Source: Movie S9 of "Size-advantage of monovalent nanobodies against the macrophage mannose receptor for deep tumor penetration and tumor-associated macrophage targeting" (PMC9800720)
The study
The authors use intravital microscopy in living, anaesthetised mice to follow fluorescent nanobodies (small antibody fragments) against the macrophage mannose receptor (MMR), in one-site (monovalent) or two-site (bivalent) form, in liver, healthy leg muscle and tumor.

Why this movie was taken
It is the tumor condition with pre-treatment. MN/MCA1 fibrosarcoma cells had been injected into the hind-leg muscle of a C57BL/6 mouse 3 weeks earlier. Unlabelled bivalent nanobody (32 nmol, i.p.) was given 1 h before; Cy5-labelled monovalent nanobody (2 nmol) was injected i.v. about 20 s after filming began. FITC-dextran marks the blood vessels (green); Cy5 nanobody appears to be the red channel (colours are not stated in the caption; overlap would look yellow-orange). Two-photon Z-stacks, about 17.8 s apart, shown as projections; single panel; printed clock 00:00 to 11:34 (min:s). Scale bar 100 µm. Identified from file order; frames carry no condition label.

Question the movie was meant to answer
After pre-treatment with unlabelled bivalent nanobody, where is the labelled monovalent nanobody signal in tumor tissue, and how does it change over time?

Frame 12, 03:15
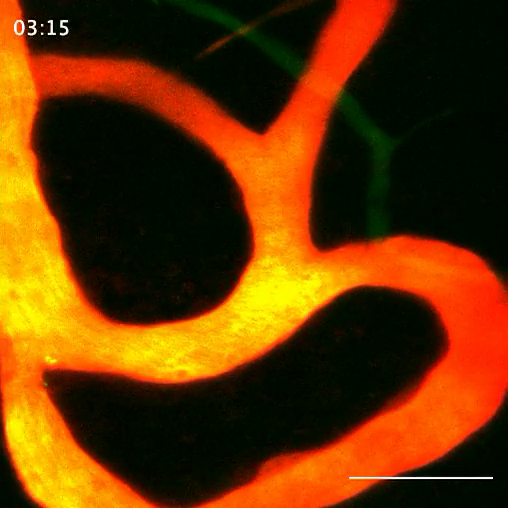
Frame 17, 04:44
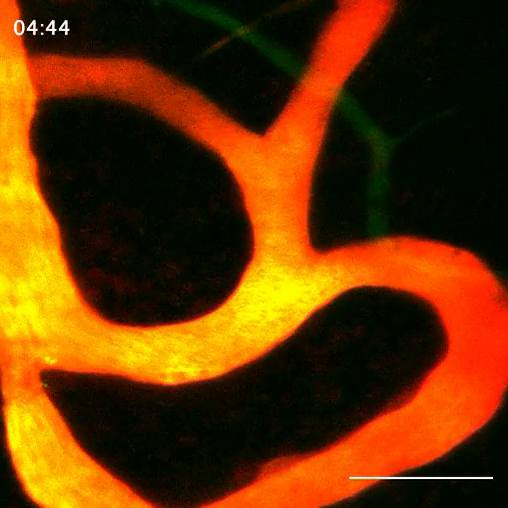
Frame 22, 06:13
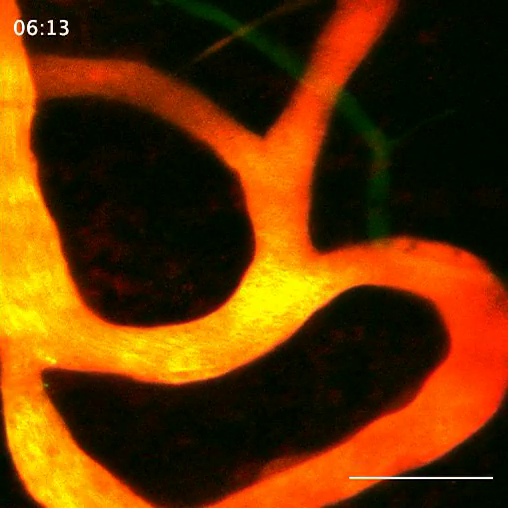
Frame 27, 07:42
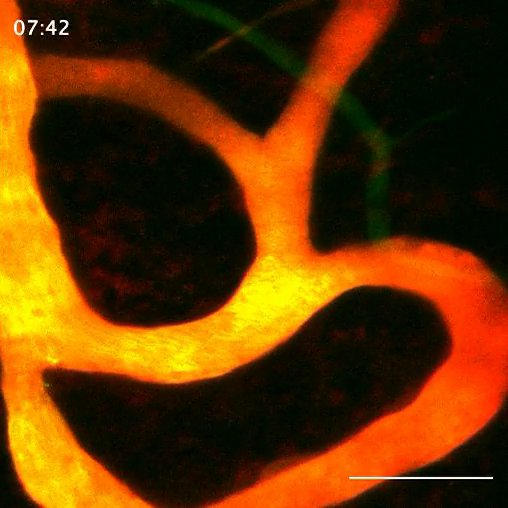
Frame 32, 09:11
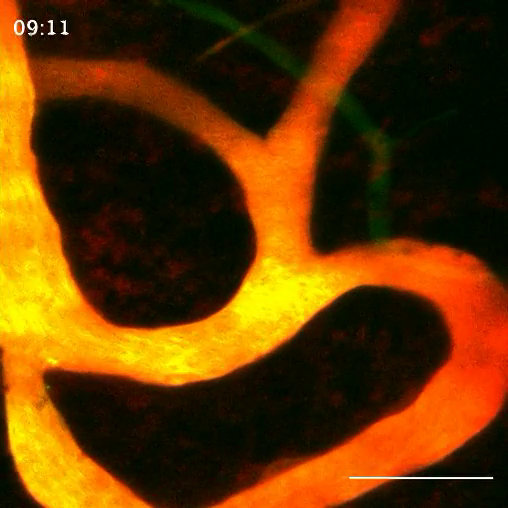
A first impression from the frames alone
Fixed nanobody patches build up in tumor tissue despite a 16-fold molar excess of unlabelled bivalent nanobody given 1 h earlier. Seen: weak Cy5 patches emerge from about 02:40, recur at the same sites without matching dextran, and brighten while Cy5 in the upper arch falls; the strongest level off after about 09:11. The doses (32 versus 2 nmol) come from the background. Inference: this suits tumor MMR sites the larger, receptor-trapped bivalent form had not reached, while the smaller tracer arrives within minutes. Turnover of fresh receptor, or matrix trapping without binding, could look the same because plasma never cleared.

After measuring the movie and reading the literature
Nanobody spots still form in pre-blocked tumor
After a large dose of unlabelled two-site nanobody, the labelled one-site nanobody still leaked into the one tumor field filmed and built up in 28 fixed spots within minutes, as the authors themselves report, plot and explain.

Macrophages in tumor tissue carry the mannose receptor (MMR) that the nanobody binds. This movie asks whether a small labelled nanobody still finds receptors after a large unlabelled two-site dose. Two limits come first. No non-binding nanobody, MMR-deficient mouse or macrophage marker is filmed, so the movie cannot show binding. And this is one field in one mouse.

What is seen is solid. 28 of 28 spots, about 8 µm across, stand out from their own surroundings in held-out late frames; none does at the bolus and none has matching dextran. Maps from alternate late frames agree at r = 0.99. Red in the dim upper arch falls by nearly half meanwhile. Two measurements go against the first account. The spots do not simply level off: 26 of 28 still rise at the end, though the brightest slow. And surrounding tissue brightens in step, leaving the spot-to-surround ratio flat near 2.2. Uneven interstitial pooling could give that. The same test shows no clear climb in the unblocked tumors, so it does not exclude binding.

Similar spots form in 3 of 3 movies without pre-treatment: two tumor, one muscle. Pre-treated muscle, where they should be missing, was inconclusive in my hands because red followed dextran; the authors report no signal there.

Retention on incompletely blocked macrophages remains most likely, about 70%, mainly because the authors' tissue from pre-treated mice shows overlap with F4/80 and MMR antibody. Why sites stay free is untested. Poor reach of the two-site form is supported by its lower tumor uptake and by a flatter distance profile in this one field. Against it, that form at blocking dose does reach tumor cells widely, and vessel geometry alone could flatten the profile. Recycling or plain undersaturation fit equally well.

The source paper has all of this. Fig 4A is this movie, with arrows in the same loops, and Fig 4E-G plot the slow, reduced rise in four recordings. The Results state that targeting persists, delayed and dimmer. The Discussion gives incomplete occupancy, poor reach, displacement deeper into tissue, and recycling. Relief of a binding-site barrier by unlabelled antibody is also reported for full-size antibodies in patients.

What remains is small: per-spot curves, the flat ratio, and a one-field distance profile that the raw stacks could test. The finding is real, intended by the experiment, and already published.

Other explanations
1. Incomplete saturation through high macrophage load, or recycling that exposes fresh MMR: about 35% as the main reason sites stay free. For: the authors raise both; blocking works in liver and most organs. Against: nothing measured here separates it from unequal reach.
2. Tracer pooled in uneven interstitial space or trapped without receptor: about 25% as the main cause of the spots. For: constant patch/ring ratio, haze rising with patches, plasma never cleared. Against: 28 of 28 fixed spots about 8 µm wide, and ex vivo overlap with MMR and F4/80. No in vivo non-binding control found.
3. Vessel glow, bleed-through or out-of-focus capillaries: under 5%. Against: 0 of 28 at the bolus, 0 of 28 with dextran contrast.
4. Drift, compression or display artefact: under 3%. Against: r = 0.99 repeat, drift 2 px or less.

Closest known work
PMC9800720 (opened; the source) is the nearest: same movie, same finding, same explanation, same recycling rival. Left as new: only per-patch time courses, the flat patch/ring ratio, and a one-field distance profile.
PMC7652891 (opened in passages): unlabelled antibody loading dose improves antibody-dye distribution in human tumors by relieving the binding-site barrier, with lower healthy uptake; differs in full-size anti-EGFR antibody, excised tissue, cancer cells as target.
PMC8895951 (not opened, search text only): transient inhibition of trastuzumab binding deepens penetration; different target and mechanism.
PMC7019176 (not opened, search text only): intravital imaging of monovalent and biparatopic EGFR nanobody conjugates in tumors; no blocking dose mentioned in that text.
The authors' earlier radiolabelled work (their reference 21) is cited for the same blocking result; my searches did not return it and I did not read it.

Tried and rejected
Ratio test for retention: patch/ring ratio should climb under selective retention; it stayed at 2.2-2.3 in S9, with no clear climb in S7 (2.1-2.6) or S8 (2.7-3.5). It therefore gives no support for binding and also would not have detected it in the unblocked tumors, so it cannot exclude it either. Bleed-through: an early map including vessel margins gave red-green r = 0.7; away from vessels it is 0.16 and 0 of 28 patches have dextran contrast. Green contrast above 3 does occur at 3 of 15 patches in S7, 1 of 14 in S8 and 1 of 15 in S4. S6 as a clean negative: first mask too small (2,002 px); the wider mask gave a static red pattern that tracked dextran (r = 0.66), so it neither confirms nor contradicts the authors' statement. Whole-vessel clearance: rejected for saturation. Absolute brightness between movies: rejected for display scaling and depth.

